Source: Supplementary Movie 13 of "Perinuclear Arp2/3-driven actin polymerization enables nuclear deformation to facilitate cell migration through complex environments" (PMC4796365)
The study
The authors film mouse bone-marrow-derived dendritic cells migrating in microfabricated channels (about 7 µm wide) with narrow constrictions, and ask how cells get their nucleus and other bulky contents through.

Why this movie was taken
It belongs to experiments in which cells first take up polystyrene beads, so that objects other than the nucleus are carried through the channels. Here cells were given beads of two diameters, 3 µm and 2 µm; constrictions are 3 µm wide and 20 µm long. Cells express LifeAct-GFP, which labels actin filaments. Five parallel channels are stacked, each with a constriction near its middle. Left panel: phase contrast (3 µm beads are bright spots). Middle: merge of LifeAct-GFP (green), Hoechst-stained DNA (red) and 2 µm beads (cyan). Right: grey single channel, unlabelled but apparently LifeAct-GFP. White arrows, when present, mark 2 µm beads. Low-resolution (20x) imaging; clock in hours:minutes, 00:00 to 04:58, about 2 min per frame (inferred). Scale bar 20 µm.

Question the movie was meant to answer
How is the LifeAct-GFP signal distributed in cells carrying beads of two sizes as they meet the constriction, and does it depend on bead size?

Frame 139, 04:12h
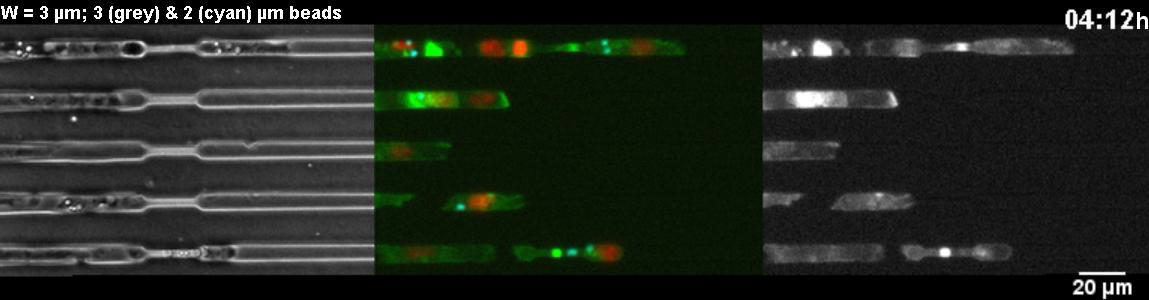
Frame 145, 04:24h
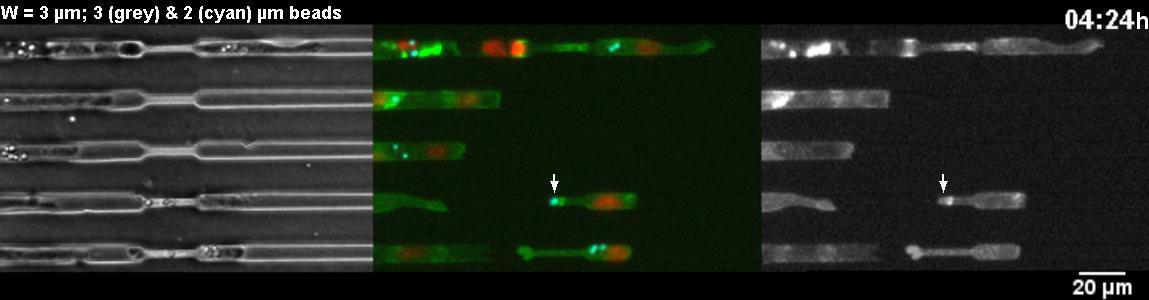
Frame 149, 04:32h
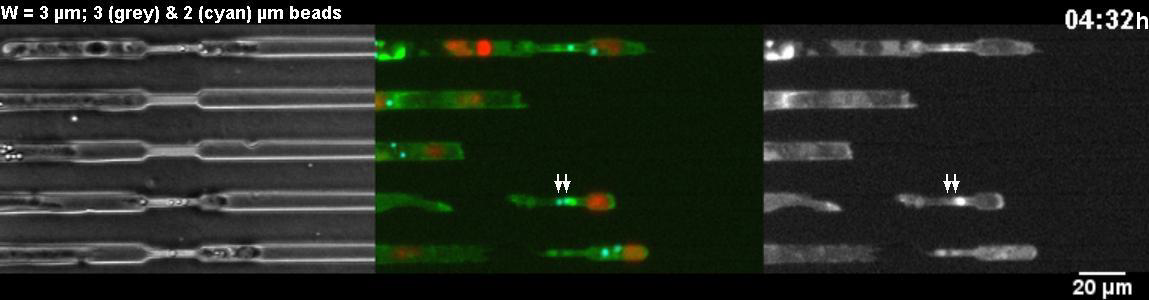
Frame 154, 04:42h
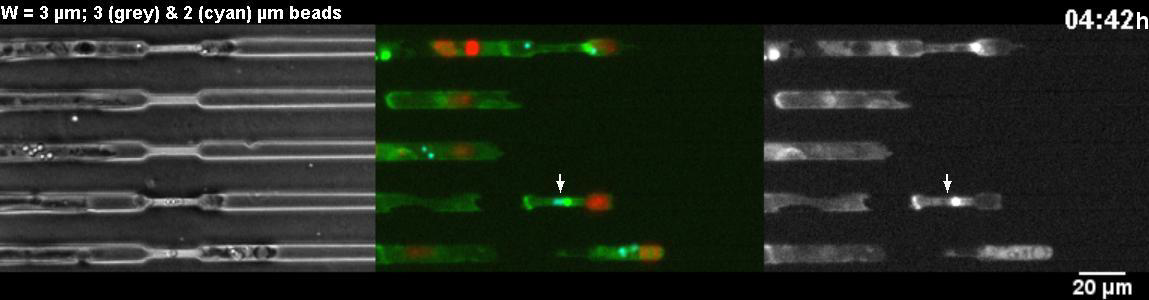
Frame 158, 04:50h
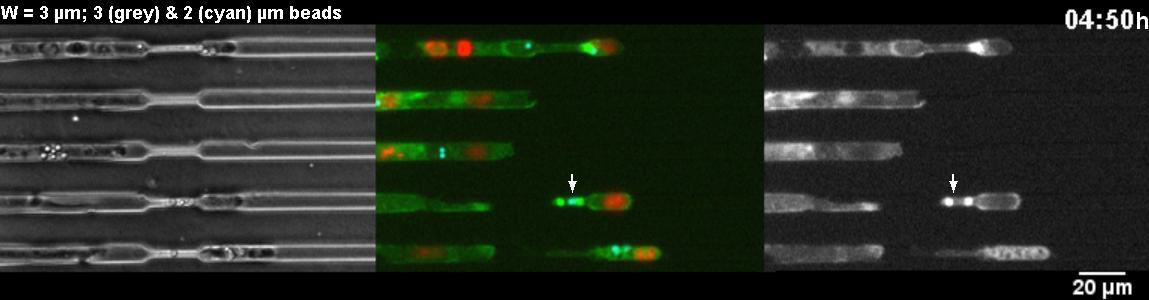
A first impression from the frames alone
A cell appears to abandon its wedged bead as the coat collapses, then moves on. Seen: the focus is bright through 04:20 and collapses by 04:22; a round object stays where it had been, while the 2 µm signal and nucleus move forward and the tail leaves the entrance. Inference: the cell may expel the phagosome or pinch off the tail that holds it, a way to shed cargo that will not fit. Whether coat loss triggers release or follows it is open.

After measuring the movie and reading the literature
A stuck bead stays as its cell slides forward
One dendritic cell that had held a tightly fitting plastic bead in a narrow channel for over two hours lost the bright actin signal on it within minutes and its body slid forward while the bead stayed put, but a thin strand still joined them when the film ended and the cell's nucleus had shrunk, so deliberate dumping of the bead is not shown.

First, what could not be shown. Release of the bead needs a membrane marker and an outside-only dye, and cell death needs a viability dye; the movie has neither. Two of three stand-ins I used for cell failure came out against me when the same measure was run on two other cells.

What is seen, in one cell: the bottom-channel cell held a 3 µm bead in a 3 µm constriction for over two hours under a saturated LifeAct focus. Bead and focus move together for frames 70-143 (r = 0.99). The focus is saturated at 04:20, clearly lower at 04:22 and at local background at 04:24. The bead then stays within a pixel for 38 min while the nucleus and front advance about 25 µm. The tail leaves the entrance about ten minutes after the coat is gone. The first reader's observation is therefore confirmed.

The reading of shed cargo is not supported. A dim LifeAct strand, well above the empty channel, still joins bead and body in the last frame, and in Movie 12 a cell that ran far ahead on such a tail is later back with its bead. The nucleus also shrinks by about a third from 04:48 with total Hoechst roughly unchanged, in this cell and in neither control. With the loss of fine LifeAct texture this makes a failing cell my first choice, at about 0.5. Against it: higher nuclear LifeAct and a dim front also occur in the row-1 cell, which keeps its nuclear size; front and texture were already changing before the coat was lost; texture partly recovers; and the cell still moves. Why the coat was lost, and whether that freed the body, is untested.

Beads left behind are already in the source material. At 2.5 µm, 39% of 33 cells passed but none of 33 beads did. Of 18 Movie 12 cells viewed, one leaves its beads and moves on, one breaks from its bead-filled rear under the authors' label 'Cell rupture', and one is ambiguous. The text I read does not discuss this as cargo loss. Actin on phagosomes has been inversely linked to expulsion of Cryptococcus from macrophages, without confinement and with flashes extremely rare on latex beads (PMC2920849).

Verdict: one confirmed event, a new case of something the authors' own movie shows. Scoring many stuck beads with membrane, outside-bead and viability dyes would tell whether coat loss ever precedes release in healthy cells.

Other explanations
1. Tethered and not released: a reversible actin drop in a living cell that could still retrieve the bead, about 0.28. For: strand to the last frame; in Movie 12 at 2.5 µm the row-3 cell goes far ahead on a thin tail from its bead, then is seen back on the near side with it; texture recovers. Against: nuclear shrinkage.
2. Living cell leaves the bead by tail retraction or pinching, about 0.15. For: 1 of 18 Movie 12 cells, apparently healthy, leaves two beads within about 2 min. Against: no break seen here.
3. Exocytosis of the phagosome, about 0.05. For: only the wedged bead stays. Against: residual LifeAct at the bead; no membrane or outside dye.
4. Artefact (drift, duplicates, wrong object, scaling), about 0.02. Against: registration, r = 0.99, and no step in rows 1-3 between frames 142 and 144. For: row 1 falls between 144 and 146, rows 2-3 drift up, and the focus is saturated, so earlier thinning would be hidden.

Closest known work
PMC4796365 (source, opened): nearest. Same cells, beads, channels; beads left behind are visible in Movie 12 and implied by Figure 6e. Left as new: one cell in which the coat is lost before the body moves off a stationary bead, with later nuclear shrinkage.
PMC2920849 (opened, passages): actin on phagosomes holding Cryptococcus in macrophages is inversely related to non-lytic expulsion; flashes extremely rare on latex beads. Differs: yeast, no confinement.
PMC10019626 (opened only by a bead/latex search, no match): vomocytosis of Cryptococcus from mouse bone-marrow dendritic cells.
Abstracts only: PMC3430864 (Candida expelled from macrophages), PMC11473597 and PMC7617726 (migrasomes on retraction fibres).
No other hit described a rigid phagosome left in a constriction; absence from these searches is weak evidence.

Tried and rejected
Dropped from my first report: that loss of nuclear exclusion and of the bright front mark failure (controls in a check show both without nuclear shrinkage); that all changes begin together at 04:22 (front ratio and texture were already lower by frame 142); that the body turns grainy at once (measured texture goes down first and rises only from about frame 157); that row 4 is normal throughout at exit (nuclear/cytoplasmic 1.11 and front/nucleus 0.46 at frame 162).
Measurements not used: a check nuclear/cytoplasmic curve (5.4 px panel offset ignored) and its focus trace after frame 144; a check nuclear areas for rows 4 and 1 in frames where the mask was cropped, redone; a check failed, rerun as a check.
Movie 12 row-4 beads at 3 µm already lie partly outside the green tail, so may never have been inside; counted as ambiguous. Looped rows counted once. Movie 12 cells were chosen by the authors, so 1 of 18 is no rate. Movie 9 viewed only.

